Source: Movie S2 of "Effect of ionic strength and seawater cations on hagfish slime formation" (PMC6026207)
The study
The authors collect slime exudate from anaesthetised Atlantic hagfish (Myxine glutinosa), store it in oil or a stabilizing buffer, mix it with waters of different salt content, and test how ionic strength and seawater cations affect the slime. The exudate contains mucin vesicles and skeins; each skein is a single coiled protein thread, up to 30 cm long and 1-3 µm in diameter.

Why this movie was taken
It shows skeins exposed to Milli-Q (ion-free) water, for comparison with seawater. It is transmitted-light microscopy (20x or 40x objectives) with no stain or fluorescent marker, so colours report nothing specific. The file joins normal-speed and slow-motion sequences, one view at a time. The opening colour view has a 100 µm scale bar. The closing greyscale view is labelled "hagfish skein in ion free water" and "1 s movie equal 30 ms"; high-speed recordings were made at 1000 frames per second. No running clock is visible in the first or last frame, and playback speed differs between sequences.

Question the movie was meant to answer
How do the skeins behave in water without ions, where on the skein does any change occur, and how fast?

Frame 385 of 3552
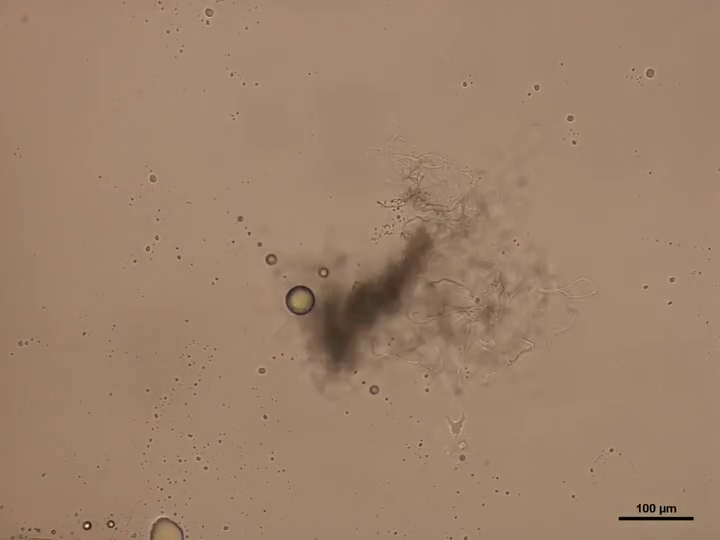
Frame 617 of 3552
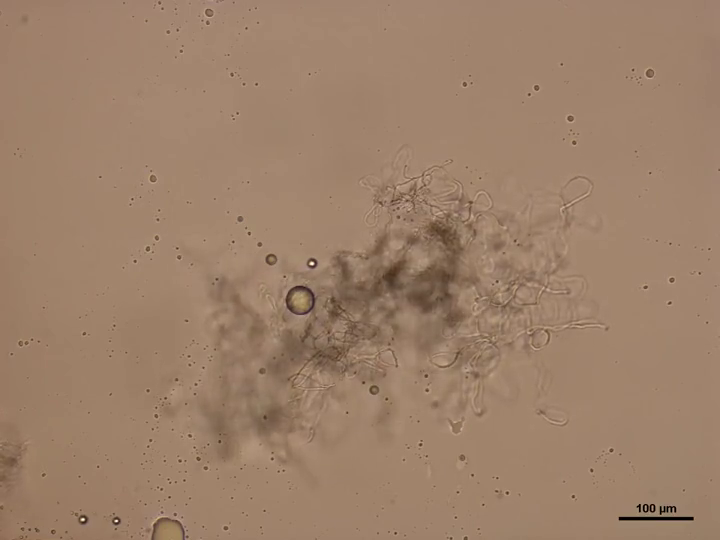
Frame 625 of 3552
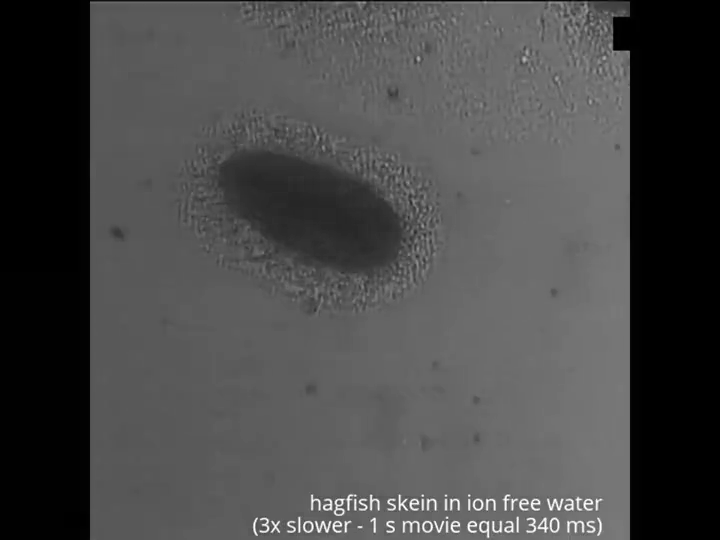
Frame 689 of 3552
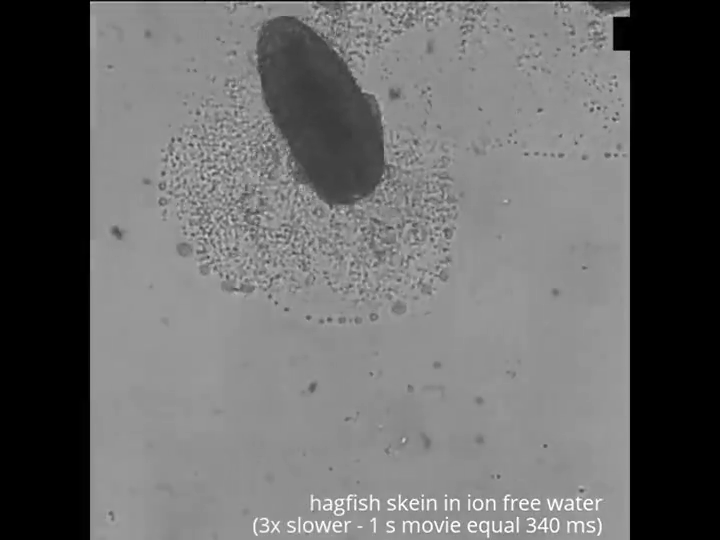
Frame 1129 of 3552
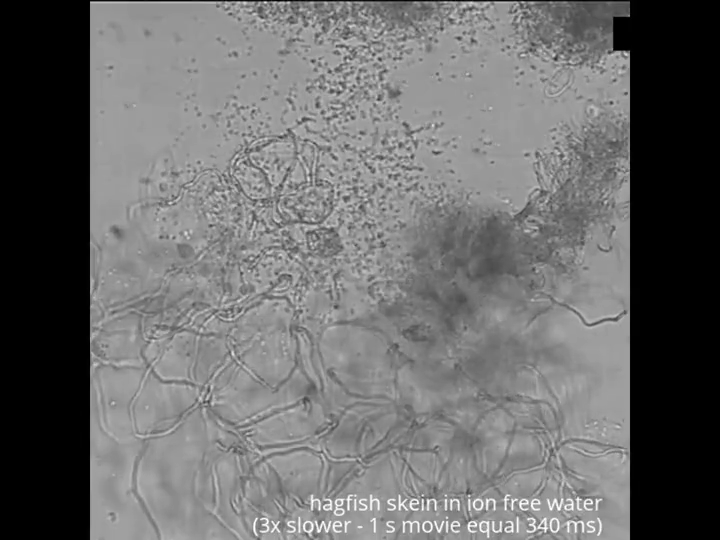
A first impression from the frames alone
Freed thread forms lasso and double-stranded hairpins, as if pairs of strands twist or stick together. Several freed loops are not open arcs. Two arms run close together as a stalk and end in a small rounded eye: a lasso at frame 385, long doubled strands at frames 569-617, and a lasso at frame 965. The notes call these slack hairpins with retained curvature, which does not by itself explain arms that stay apposed for tens of micrometres. Geometry predicts that pulling coils off the end of a fixed coil adds about one turn of twist per loop, and a slack twisted thread can writhe into doubled stalks. The other possibility is residual adhesion between neighbouring strands. That would be surprising if unscreened charge repulsion drives the opening. Both explanations are inferences, and focus and projection could make separate arms look joined.

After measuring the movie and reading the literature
Slime-thread hairpins may be ordinary coil loops
Freed hagfish slime thread in pure water does form lasso and narrow hairpin shapes, but only one lasting doubled strand with a crossing could be followed, and similar paired loops appear in salt water, so ordinary coil loops seen sideways explain them better than twisting or sticking, which remains untested.

What could not be tested comes first. Whether the two arms touch, and whether the thread is twisted, needs focal stacks or polarised light, which these movies lack. How often doubled strands should arise by chance was not measured.

When a hagfish skein bursts open in pure water, loops of its single thread spill out. The first reader saw lassos and doubled hairpins and suggested twisting or sticking. The shapes are there. At frame 385 a loop about 48 µm long and 23 µm wide sits on a stalk. Later, in what is probably the same loop, a narrow doubled strand lasts to frame 619. It is not one thread's two edges. In the third trial a lasso appears near 965, with almost no stalk.

They are few. Of about 11 loops separable by eye at the margins, 3 are narrow and doubled and 1 has a clear, lasting crossing.

In that one strand the distal arms lie 5-7 µm apart in all 11 frames where the tip was held, wider than the 1-3 µm thread, and one arm is consistently brighter, as if at another depth. They are unresolved at one place, perhaps two. The one lasso neck followed in trial three opens and then crosses again. Lasting adhesion along the strand is therefore unsupported, though contact at the crossing is open.

Two of my own tests did not hold. The eye does not keep a constant length (36, about 25, then 35-45 px), so a loop turning edge-on cannot be separated from a crossing that shifts. Dark spots at the tips are not specific, because debris and crossings give them too.

The remaining case for ordinary loops is comparative. Skein loops are built with a tight apex and two limbs. In the high-salt movie a row of freed coils looks like paired arcs, and the paper's seawater panel shows coils as stubs. Both other skein movies show narrow paired loops; neither resolves a lasting crossed stalk. So paired arms do not require ion-free water.

The paper reports tangling but not these shapes; Fig 3c shows similar ones. The nearest paper, PMC4931674, already describes hairpin-shaped loops and proposes twist per loop; what is left is one freed strand. I put pre-formed loops in projection at about 65%, twist at 22% and adhesion at 9%. A focal stack of one hairpin in pure water and in seawater would decide.

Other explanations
(a) Twist released from the coil makes the thread writhe into short doubled stalks: about 22%. For: 1 of 3 narrow strands has a lasting crossing, perhaps two; the shorter eye at 439 would fit a crossing that had moved toward the tip; a twist per loop is proposed in print. Against: no multi-turn twist seen, 2 of 3 narrow strands show no clear crossing, later length is back to 35-45 px, handedness unreadable.
(b) Residual adhesion by glue or mucus: about 9%. For: a skein glue is known and the paper argues low salt may leave glue on threads; contact at the unresolved region is not excluded. Against: 5-7 µm gap distally; the one neck followed is not lastingly bonded.
(c) Optics or encoding (one thread's two edges, blended frames): about 4% for the main strand, whose cores are split by a deep dark gap and merge and part; likelier for fainter parallel lines.
Side point: the reader's surprise rests on charge repulsion between strands, but the paper attributes fast opening to thread swelling and glue dissolution.

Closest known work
Nearest: PMC4931674 (opened). It describes tight-apex loops with two limbs and proposes a twist per loop and torsional strain release. Same: hairpin-shaped loops, twist idea. Left as new: only the sight of one freed loop in ion-free water as a lasting doubled strand with a crossing.
PMC5550916 (opened by keyword): M. glutinosa skein glue and loops sticking in storage; concerns failure to unravel.
PMC12752651 (opened by keyword): synthetic skeins, adhesive, elastic energy; no freed natural hairpins in the passages read.
PMC10005773 (opened by keyword): helical epidermal threads, another cell type.
PMC6026207 (source): tangling in Milli-Q and Fig 3c.
Bernards 2014 and Winegard 2014 did not come up in the searches and were not read.

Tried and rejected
Two optical edges of one thread: rejected for the main stalk. Constant eye length as proof of rotation: withdrawn, the length varies. Dark tip spots as proof of an end-on thread: withdrawn, not specific. Lasting bond at the 965 neck: not supported, 1 neck. Automated eye segmentation returned nothing; per-frame tip tracking failed in 8 of 19 late frames and most early ones. Frequency against salt movies not counted: S3 is 480x360, and density and focus differ. A search on twisted-filament writhing gave DNA or general topology papers.

